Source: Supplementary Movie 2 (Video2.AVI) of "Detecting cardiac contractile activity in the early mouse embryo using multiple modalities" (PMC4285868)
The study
The authors develop ways to film heart formation, contractile activity and calcium transients in early mouse embryos, using brightfield time-lapse, confocal calcium imaging and atomic force microscopy.

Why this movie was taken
It tests fast brightfield filming of the developing heart in a cultured embryo. An embryo dissected at about E7.75 (cardiac crescent stage) was held under vacuum grease in a glass-bottomed dish at 37°C-type culture conditions with 5% CO2. Brightfield embryos came from Hex-GFP males crossed with CD1 females; only greyscale brightfield is shown here, with no fluorescent marker and no drug treatment. Four panels, left to right, show the developing heart region at 2, 4, 8 and 13 hours from the start of culture, played side by side. No structures are labelled. The printed clock runs from 0 to 665 ms for all panels; the text describes 10 s recordings at up to 10 frames per second, so the true frame interval is unsure. Scale bar 100 µm, for all panels.

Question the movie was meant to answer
Is there contractile movement in the developing heart region at each culture time, and if so, where, and how does it compare between times?

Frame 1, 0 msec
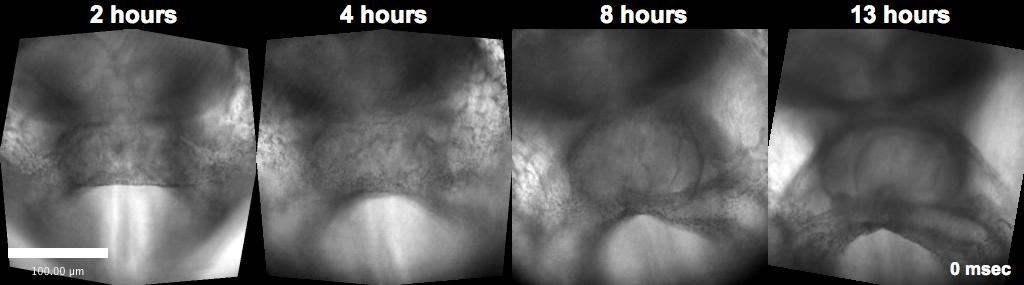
The forming heart of a mouse embryo is caught here at four ages, as mesoderm reshapes from a crescent towards a tube. At this stage, cardiac progenitors lie in an arc beneath the head folds, against the foregut endoderm. As the foregut pocket deepens, the two sides of the arc come together at the midline and bulge out as a tube: a thin myocardial wall around an endocardial lining, separated by matrix-rich cardiac jelly. In other work, the differentiating myocytes show calcium transients before they visibly shorten. Beating then becomes coordinated as sarcomeres mature and the cells couple electrically.

At 2 hours the cardiac region is a shallow transverse band between the head folds and a bright opening, probably the anterior intestinal portal. At 4 hours it is deeper but still a band. By 8 hours it has rounded into a bulge crossed by fine folds or internal boundaries, and by 13 hours a curved inner contour sits within a darker outer wall, probably endocardium inside myocardium.

So morphogenesis is well advanced across these ages, but shape alone does not reveal contraction. The coming milliseconds test whether each stage moves, and which part of the wall does so.

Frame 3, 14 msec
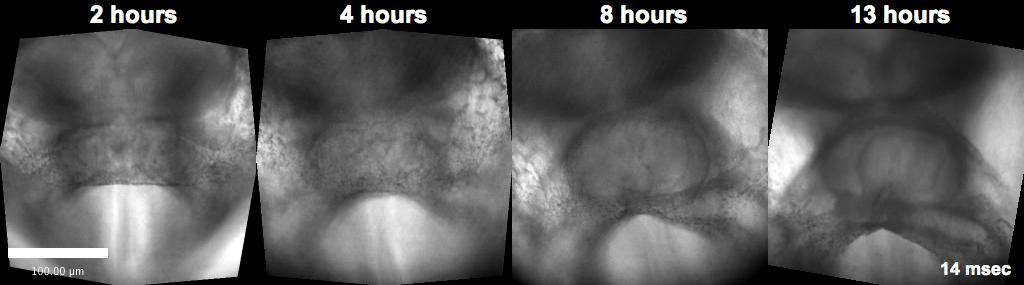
At 8 hours, the heart already moves, and this interval probably shows it relaxing. The inner fold along one side swings outward until it nearly meets the outer wall, the creases in the middle soften, and the whole bulge widens slightly while the foregut opening beside it stays almost still. Such local movement argues against drift of the embryo. As myocytes release tension, the wall would recoil and the soft jelly and endocardial lining would spread out again. The folds I noted at 8 hours were therefore probably partly creases of a contracted heart rather than fixed boundaries.

The 2-hour crescent is relaxing too. Both flanks spread outward and toward the head by a few micrometres, one flank ahead of the other, and the rim of the foregut opening slides back with them while the head folds stay still. So myocytes on both sides of the crescent probably already shorten before any tube exists.

At 13 hours, the inner contour on one side shifts inward by 14 ms, perhaps early contraction, though the phase is not yet certain. The recordings are separate, so their beats need not align. The 4-hour band shows only a slight change in one flank.

Relaxation within 14 ms would be remarkably fast for such immature muscle; the reported frame rate suggests the printed clock may understate the real time.

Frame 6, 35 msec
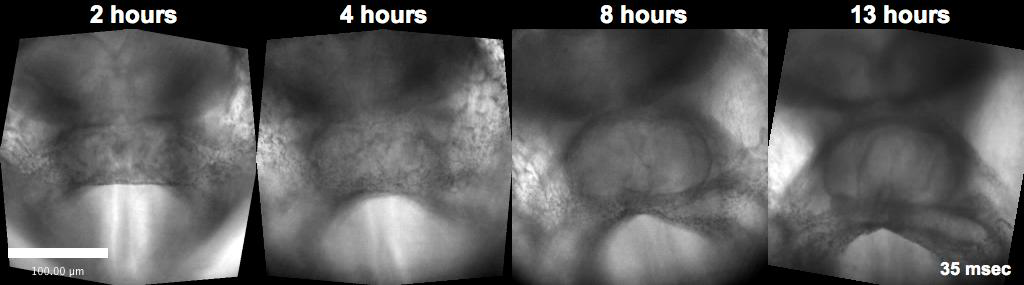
At 13 hours, the heart completes most of one beat, and its two sides act in sequence. At 21 ms on the printed clock one side wall draws in toward the midline, its dark outer layer thickens, and the inner contour beside it is pushed inward. At 28 ms that wall has largely moved back out, while the opposite wall is now drawn in and a crease stands clear of it. By 35 ms the second side is also easing. The foregut opening and head folds barely move, so the heart is generating the force itself. Myocytes that shorten around the tube would thicken the myocardium and squeeze the jelly and endocardium into folds. The slight narrowing I noted at 14 ms was therefore probably the onset of this beat.

The lag of about one frame between sides suggests excitation crossing electrically coupled muscle, though uneven mechanics could also delay one side.

At 2 hours, the crescent finishes relaxing, the later flank last, and is at rest by 28 ms. The 8-hour heart stays relaxed, with its inner fold still against the wall, so it is between beats. The 4-hour band is still at rest, with at most a first slight shift in one flank by 35 ms.

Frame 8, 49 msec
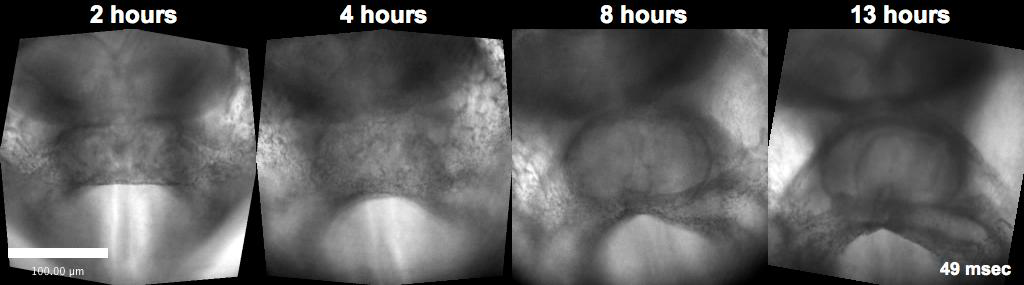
At 4 hours, the cardiac band contracts, one flank first and then the other. At 42 ms the first flank has moved in toward the midline and darkened. By 49 ms the opposite flank is also drawn in, where a pale area gives way to a dark patch beside the brighter middle. The flanks move inward by roughly 10 µm, far more than the rim of the foregut opening, which shifts by only about 1 µm, and the head folds do not follow. That argues against drift or a general focus change, although tissue passing through the focal plane could add to the darkening.

Myocytes shortening in the sides of the band would bunch and thicken the tissue there. In cultured mouse embryos, contraction begins in foci in the lateral parts of the crescent, and calcium transients spread laterally across the midline (PMC5059139); this pattern fits both. Only a return to the paler state, and repetition, would confirm a beat.

The 8- and 13-hour hearts stay essentially relaxed, with only slight shifts of their inner contours. The 2-hour crescent is at rest between movements.

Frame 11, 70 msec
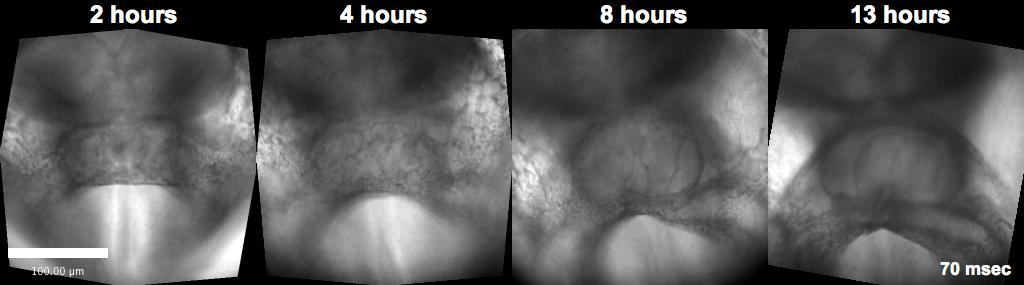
At 8 hours, the heart contracts again, confirming a repeating beat. By 56 ms one side wall begins to draw in and the central creases darken. By 63 ms the bulge is clearly narrower and the inner fold on the opposite side has pulled away from the outer wall. At 70 ms it is still creased, though the first wall has begun to ease outward. Each wall moves by roughly 6–10 µm while the foregut opening shifts by less than 1 µm, so myocytes in the wall are probably shortening and buckling the soft jelly and endocardial lining. This supports the relaxation I proposed at 14 ms.

The heart at 0 ms was creased in a slightly later phase than at 70 ms, with the first wall already eased out, so one cycle takes a little over 70 ms on the printed clock, about 850 beats a minute and implausible here. At 10 frames per second it would be about 1 s, which is far more reasonable.

At 4 hours, both flanks are drawn in at 56 ms and have largely returned by 70 ms, the first flank ahead, so this was a beat of the whole band. At 2 hours, one flank of the crescent moves inward again by 70 ms, the start of another contraction. The 13-hour heart rests between beats.

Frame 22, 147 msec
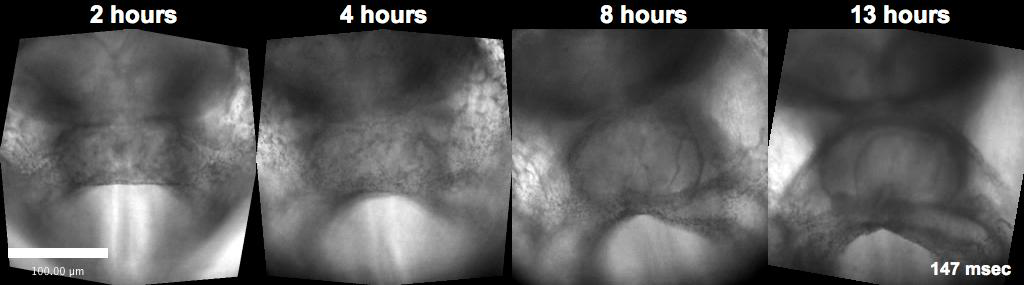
At 8 hours, the heart completes another relaxation and contraction, with its two sides again acting in sequence. By 84 ms the bulge has widened and its creases have softened, and it stays relaxed through 119 ms. By 133 ms one side wall draws in and central creases return. By 147 ms that wall is moving back out while the opposite inner fold stands clear of its wall. This repeated asymmetry suggests excitation crosses the tissue from one side to the other, as it would from a lateral pacemaker region through coupled myocytes, though uneven mechanical recoil could contribute. The cycle stays a little over 70 ms.

The 2-hour crescent completes its beat: both flanks are drawn inward and toward the foregut opening by 77–84 ms, the first flank recovers before the second, and the tissue is at rest by 98 ms. The first flank starts in again at 147 ms, about 80 ms after its last onset. This repetition shows that the crescent beats while still a shallow band.

At 4 hours, both flanks contract again from 112 to about 126 ms, the same one first, and have largely recovered by 140 ms. At 13 hours, one wall draws in at 91 ms and the opposite wall at 98 ms, another beat in the same order.

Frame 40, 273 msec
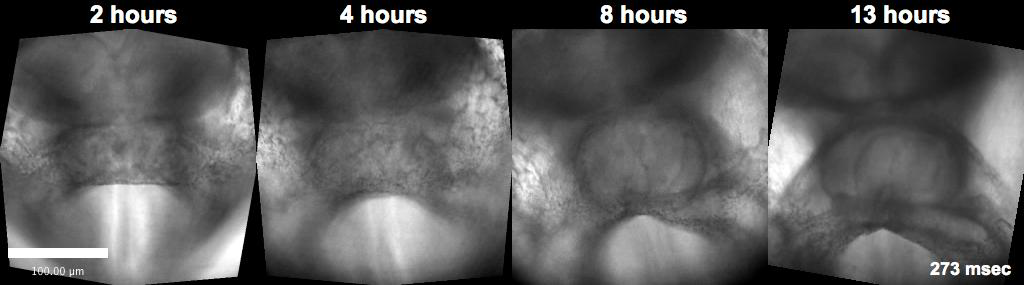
At 8 hours, the heart keeps beating steadily, with the same rhythm and the same order of movement. At 203 ms one side wall is drawn in over a creased centre. At 210 ms that wall has started to ease out while the opposite inner fold stands clear of its wall, and by 224 ms the bulge is wide and smooth. It stays relaxed through 252 ms, then the first wall leads in again by 266–273 ms. Because the same side leads each time, a consistent pacemaking side feeding coupled myocytes looks more likely, though uneven wall stiffness remains possible. The matching states at 203 and 273 ms support a cycle near 70 ms on the doubtful clock, roughly half of it spent at rest.

The 2-hour crescent beats twice, with both flanks drawn in around 154–161 and 231–238 ms. Each time the same flank starts and recovers about one frame before the other, so even this early muscle is probably coupled across the midline rather than twitching at independent rates.

At 4 hours, both flanks contract around 189–196 and 259–266 ms, the same one leading, once per roughly 70 ms. At 13 hours, beats occur at about 161–168 and 231–238 ms, again one wall before the other.

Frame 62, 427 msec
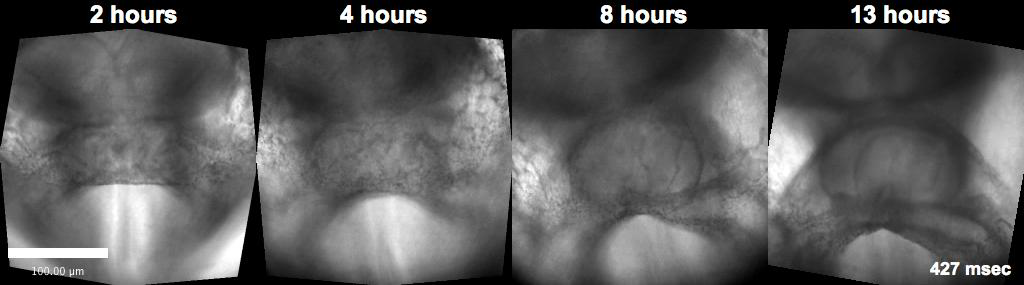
At 8 hours, the heart holds its rhythm over about two more beats, each running from one side to the other. The inner fold stands clear at 357 ms, late in a beat whose leading wall drew in at 336 ms. It spreads back by 378 ms and stays relaxed through 399 ms. The leading wall starts to draw in near 406 ms, followed by the opposite fold by 420 ms. At 427 ms the leading wall is easing out while the fold is still drawn in. A stable pacemaking side and coupled myocytes fit this regular order better than uneven recoil alone, though calcium imaging would be needed to prove it.

At 13 hours, one wall draws in at 301 and 371 ms and the opposite wall at 308 and 378 ms, so the older heart beats once per cycle of similar length. Each side is drawn in for slightly less time than at 8 hours, perhaps because calcium is cleared or tension released faster.

At 4 hours, both flanks contract around 329–336 and 399–406 ms. At 2 hours, the crescent contracts around 315–322 and 399–406 ms, a longer cycle near 80 ms, with smaller excursions than at 4 hours. In both, the same flank leads.

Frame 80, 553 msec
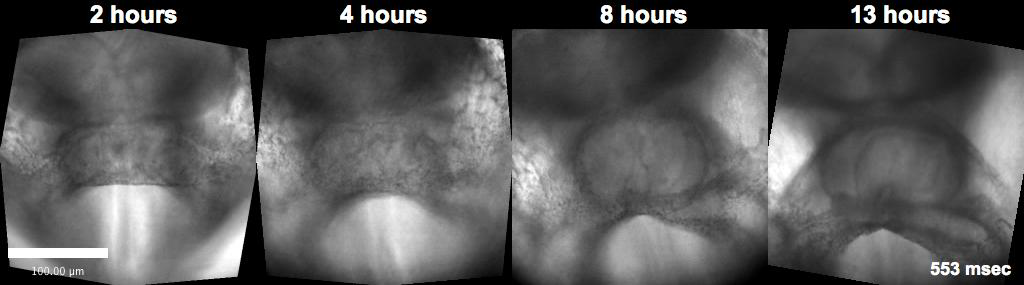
At 8 hours, the heart keeps a very steady beat. One wall is drawn in over a creased centre at 483 ms and has eased out by 497 ms, while the opposite inner fold still stands clear. The bulge then widens and rests through 546 ms before the first wall leads in again at 553 ms. Matching states at 203, 273, 483 and 553 ms fit five equal cycles, so the pacemaking cells probably fire regularly and the coupled myocytes follow each time.

At 13 hours, the heart beats at about 441–448 and 511–518 ms, one wall ahead of the other and once in every cycle. At 4 hours, both flanks contract around 469–476 and 532–539 ms, the same flank leading, also once per cycle.

At 2 hours, the crescent contracts around 476–483 ms, relaxes by about 504 ms, and begins again with its leading flank at 546–553 ms. As that flank moves in, the sides of the band look darker and more sharply outlined, as bunched tissue would. The return to rest and the repetition, with the head folds still, make contraction of lateral myocytes a much better explanation than a focus shift.

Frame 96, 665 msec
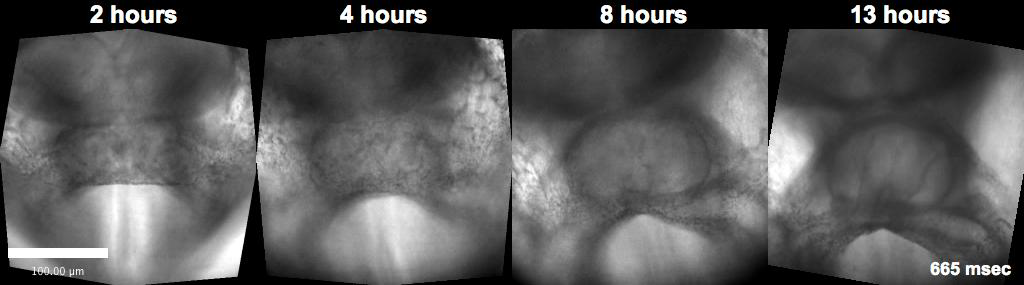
At 8 hours, the heart finishes one beat, contracts once more and ends relaxed, still on its steady rhythm. The trailing inner fold stands clear through 574 ms, and the bulge is wide and smooth from 595 to 616 ms. The leading side then draws in at 623–630 ms, and as it eases out the opposite fold stands clear of its wall at 637–644 ms, spreading back by about 651 ms. The leading side is drawn in at both 553 and 623 ms, again about ten frames apart, which supports consistent pacing from one side.

At 13 hours, the heart beats at 588–595 ms and again at 658–665 ms, one wall drawing in ahead of the opposite crease.

At 4 hours, both flanks contract around 602–616 ms and relax by 630 ms, and the leading flank moves in again at 665 ms. At 2 hours, the crescent finishes one beat by 581 ms and makes another at 630–644 ms, returning to rest by 658 ms.

All four ages therefore beat rhythmically, and in each the same flank or wall leads. What changes is the tissue that moves: small shifts in the flanks of the crescent at 2 hours, larger ones in the flanks of the deeper band at 4 hours, and movement of a folded heart wall at 8 and 13 hours.

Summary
Cardiac progenitors merge at the midline in front of the foregut opening, and their myocytes beat at every age shown, before the tube is complete. At 2 hours the shallow crescent contracts eight more times after an opening relaxation, about every 80 ms on the printed clock (onsets near 70, 147, 227, 308, 392, 469, 546 and 630 ms). Its flanks move inward and toward the foregut by about 4–5 µm. At 4 hours both flanks draw in by roughly 10 µm, nine complete times, about every 70 ms.

At 8 hours the bulge draws in and creases about every 71 ms. At 13 hours the heart also beats once in each cycle of about 71 ms, probably squeezing its endocardial lining. At all four ages one side leads the other by about one frame.

About 96 frames at 10 per second would fill the reported 10 s, so the clock probably understates time roughly 14-fold. Another brightfield movie from this study is stamped 113 ms per frame and shows a linear heart tube beating about once a second. On that basis the crescent beats about 53 times a minute at 2 hours, and the older hearts about 60.

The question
The movie answers it: contraction is present at all four culture times. At 2 and 4 hours it is strongest in the two flanks, and the rim of the foregut opening is tugged by about 1 µm. At 8 and 13 hours the side walls and inner folds move. The head folds stay almost still and every movement reverses and repeats, so drift or focus change cannot explain it.

Movement is smallest at 2 hours, grows by 4 hours, and then involves a folded wall. Because beating is already regular at 2 hours, its onset lies before this movie. In other embryos beating begins in lateral foci of the crescent, at about 30 beats a minute rising to about 60 (PMC5059139). One recording per age, with an unsure clock and one focal plane, cannot establish absolute rates, force or variation between embryos.

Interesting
1. The same side leads at every age, by about one frame over 100–125 µm. At 10 frames per second, that would be roughly 1 mm/s. A lasting lateral pacemaker feeding coupled myocytes fits, and calcium transients are known to cross the crescent from the side (PMC5059139). I am confident of the order, less of the cause, since uneven stiffness could contribute. Fast calcium or voltage imaging, with gap-junction block, would distinguish them.

2. The rhythm is regular while movement is still small: the cycle shortens only from about 11.4 to 10 frames between 2 and 4 hours, as excursion roughly doubles. Pacemaking may therefore mature before the contractile machinery, although tissue shape and focus also affect visible movement. Time-stamped calcium imaging with sarcomere labelling across these ages would test it.

3. At 13 hours each patch of wall stays drawn in for about 1.9 frames, against 2.4–2.6 at the younger ages. The lag at the start of contraction is unchanged, so faster conduction is a weaker explanation than faster calcium removal or tension release. Confidence is low because this is near the sampling limit. Faster filming with calcium imaging, plus SERCA inhibition, would test it.

